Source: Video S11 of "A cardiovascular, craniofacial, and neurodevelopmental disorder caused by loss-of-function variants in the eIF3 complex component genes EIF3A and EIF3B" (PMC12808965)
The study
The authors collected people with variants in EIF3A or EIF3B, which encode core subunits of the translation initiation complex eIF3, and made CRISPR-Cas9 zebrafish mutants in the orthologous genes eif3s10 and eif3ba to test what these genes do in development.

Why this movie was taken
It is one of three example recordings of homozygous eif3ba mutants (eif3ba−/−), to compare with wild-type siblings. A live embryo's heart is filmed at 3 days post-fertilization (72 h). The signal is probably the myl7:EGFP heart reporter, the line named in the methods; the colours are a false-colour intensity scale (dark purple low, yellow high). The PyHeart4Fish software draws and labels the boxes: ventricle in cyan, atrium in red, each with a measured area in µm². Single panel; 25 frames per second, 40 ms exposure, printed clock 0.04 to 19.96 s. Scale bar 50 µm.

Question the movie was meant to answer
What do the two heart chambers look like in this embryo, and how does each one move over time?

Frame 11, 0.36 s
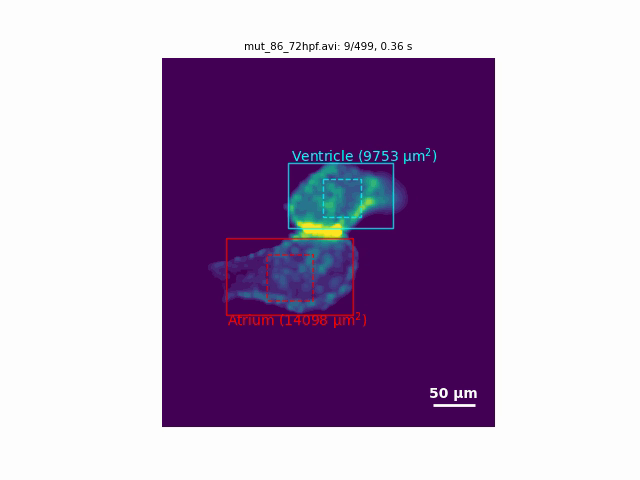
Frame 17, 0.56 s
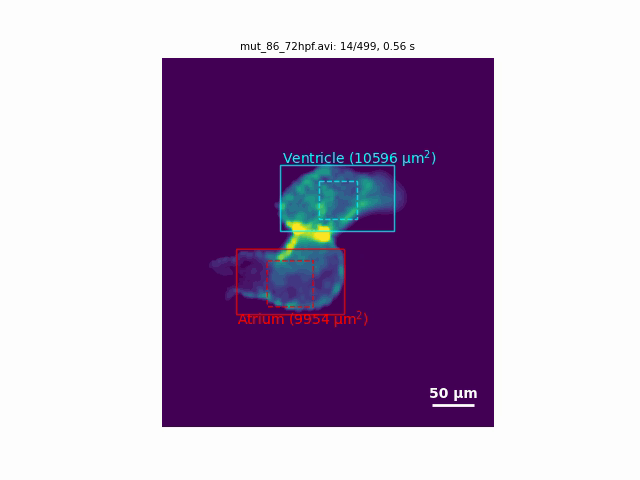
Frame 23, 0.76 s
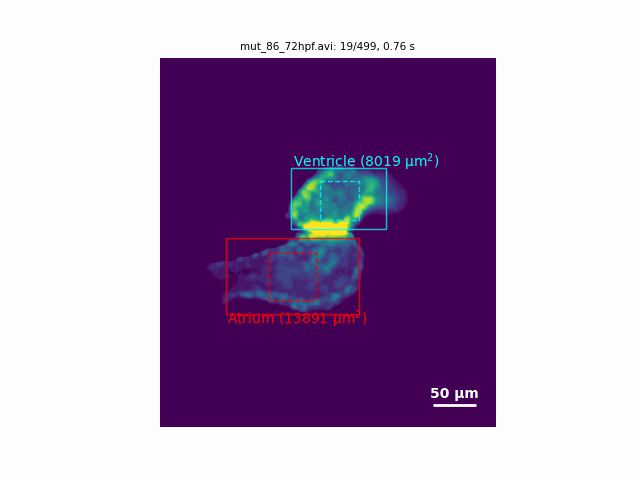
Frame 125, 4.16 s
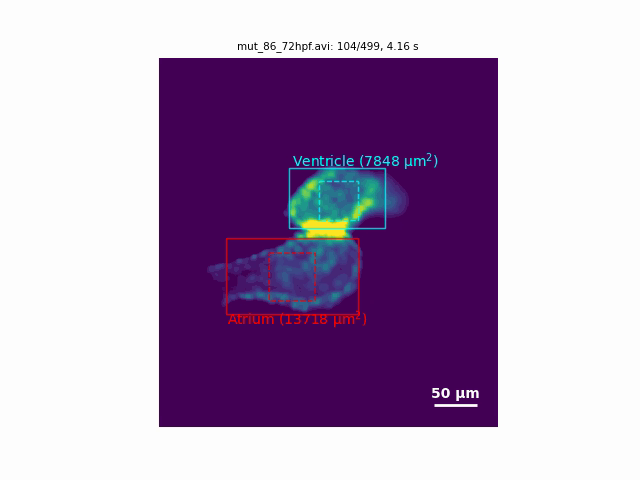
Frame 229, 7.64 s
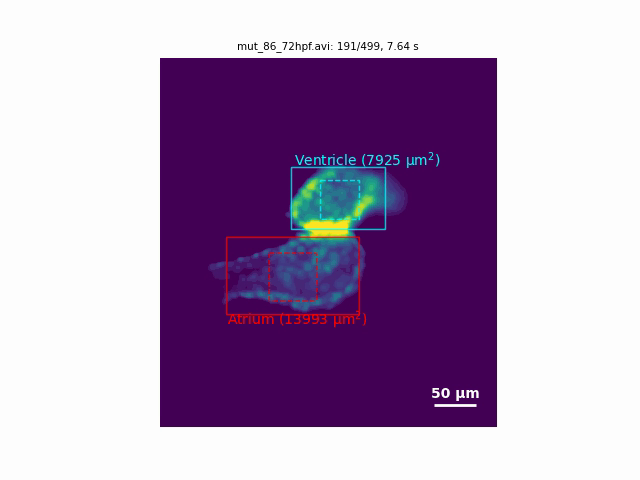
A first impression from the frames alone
Two isolated pauses of nearly equal length, each clearly shorter than two normal beats. Seen: the kymograph has 26 atrial contractions and only two long gaps, 1.24 and 1.32 s. Each is about 1.7-1.8 ordinary intervals. Both chambers rest during the gaps, and the inflow end then moves first again. Established: simple all-or-none loss of one beat leaving the pacemaker gives a gap near two cycles, while Wenckebach-type exit block or a fixed escape interval gives a shorter one. Inference: the similar, sub-double lengths suggest a discrete process, such as Wenckebach-like exit block, pacemaker reset or a backup pacemaker, rather than random late firing. The interval just after the second gap looks slightly long (about 0.8 s), as Wenckebach exit predicts, but intervals before the gaps do not clearly shorten. Two events cannot decide between these.

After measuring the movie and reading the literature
Mutant heart rests twice for under two beats
In one 20-second recording, a mutant zebrafish embryo's heart twice rests for about 1.7–1.8 beat lengths with no visible movement and then restarts; the paper already plots what appears to be this trace and mentions prolonged pauses, and why the pauses happen could not be tested.

What cannot be settled comes first: motion does not show electrical firing, two pauses are too few to define a distribution, and neither voltage imaging nor a long recording is available. The cause is therefore untested.

What is seen is firm. After removing the duplicate frames added by video conversion, two motion signals give 26 atrial beats and only two long gaps. They last 1.244 and 1.320 s, against 0.729 ± 0.046 s for 23 ordinary intervals: 1.71 and 1.81 beats. Both (2 of 2) are shorter than two local beats (z about -3.4 and -4.2), although the second equals the shortest two-beat sum elsewhere in the movie. Clock and frame differences rule out a frozen or spliced stretch. When the missing beat was due, atrium, inflow end and ventricle stay within noise, by measures that catch every real beat. The restart is ordinary: inflow end, atrium, ventricle.

A dropped beat with an unchanged clock is unlikely, because the next beat comes about 0.2 s early. Wenckebach-type block is poorly supported: the two runs that end in a pause lengthen slightly, and the one run that shortens (P = 0.004, uncorrected) is not followed by a pause before the movie ends. A blocked early impulse that resets the pacemaker, or a backup pacemaker, cannot be excluded. A pacemaker that sometimes fires late assumes least, about 45%. Against it, the two pauses are alike, no intermediate intervals occur, and nothing slows beforehand.

Of five other movies, one shows a pause: eif3ba mut_8, 1.57 s against a 1.15 s cycle, about 1.35 beats, with a cut-off silence of at least 1.6 s at the end. One eif3ba mutant, one eif3s10 mutant and two wild types show none. So 3 of 3 complete pauses, in two fish, are sub-double, but the 1.7–1.8 ratio is seen in this fish only. That speaks against a shared fixed rule without excluding one here.

The paper already has the main fact. Figure 4E shows what appears to be this recording with the same two gaps, and the text names prolonged pauses and suggests a conduction defect. Nothing read there, or in Document S1 and Figure S7, measures pause length against the beat. The nearest outside paper scores sinoatrial pauses in zebrafish embryos, more frequent with hcn4 mutation, using a stricter threshold. What is left is a small timing detail. Interest is low.

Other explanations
(1) Early impulse that fails to reach the working atrium but resets the pacemaker, about 22%. For: gives a gap under two cycles with ordinary intervals either side. Against: no early movement seen, though an electrical-only event would be invisible. (2) Wenckebach-type exit block, about 12%. For: sub-double gaps; the interval after pause 2 is the longest of its run (0.787 s) and that run shortens by 12.6 ms per beat (permutation P = 0.004, one of three runs, uncorrected). Against: that run ends with the movie and no pause follows it; the two runs that do end in a pause lengthen slightly (+8 ms per beat, not significant); the last interval before each pause is not the shortest of its run (6th of 8, 3rd of 6); intervals after pauses are not reliably long (P = 0.11). (3) Backup pacemaker at a fixed interval, about 12%. For: similar lengths. Against: same inflow-end start and shape; the pauses differ by 76 ms. (4) All-or-none dropped beat with an unchanged clock, about 7%. Against: shortfalls of about 0.2 s, z -3.4 and -4.2; the mut_8 pause is also well below two beats. For: pause 2 equals the shortest two-beat sum in the movie. (5) Camera, splice or display artefact, about 2%. Against: checks, and the paper's own trace has the same gaps. Anaesthetic or temperature as a contributor is untested: Methods mention tricaine for stills and the passages read do not state it for the videos.

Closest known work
PMC12808965 (opened): the source; what appears to be the same recording and pauses plotted, no timing analysis found. Nearest outside paper, PMC7367351 (opened by passage): 381 zebrafish embryos, 30 s atrial recordings; sinoatrial pauses (>3x the median interval) in 10.3% at 2 dpf and 2.7% at 5 dpf, with hcn4 alleles raising the odds; same kind of event, but a stricter threshold that these pauses would not meet, and other genes. It also cites trpm7 for sinoatrial pauses. PMC10126419 (opened by passage): the software paper; arrhythmia score, advises manual confirmation of arrhythmia type. PMC9281569 (opened, no useful passage): zebrafish HCN4 channels. PMC9642998, PMC7219707 (abstracts only): sick sinus and sinus arrest in zebrafish. PMC12905712 (abstract only): human sinoatrial Wenckebach, progressively shortening intervals then a pause, a pattern not found before these pauses. Left as new: only the measured sub-double length, three pauses in two fish.

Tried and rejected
Peak finding on venous-pole area minima and bright ventricular pixels was unreliable. A first sub-frame method for mut_8 mis-timed several beats (intervals of 0.73 s) and was replaced by a slope-based method, which missed the first beat; its pause agrees with the frame-level 1.56–1.60 s. Brightness peaks in mut_8 and area peaks in mmc6 included false extra peaks at 0.20–0.24 s. mmc12 is noisy; no gap shows in it. A fixed-clock Wenckebach fit was not used, because two pauses always allow one.

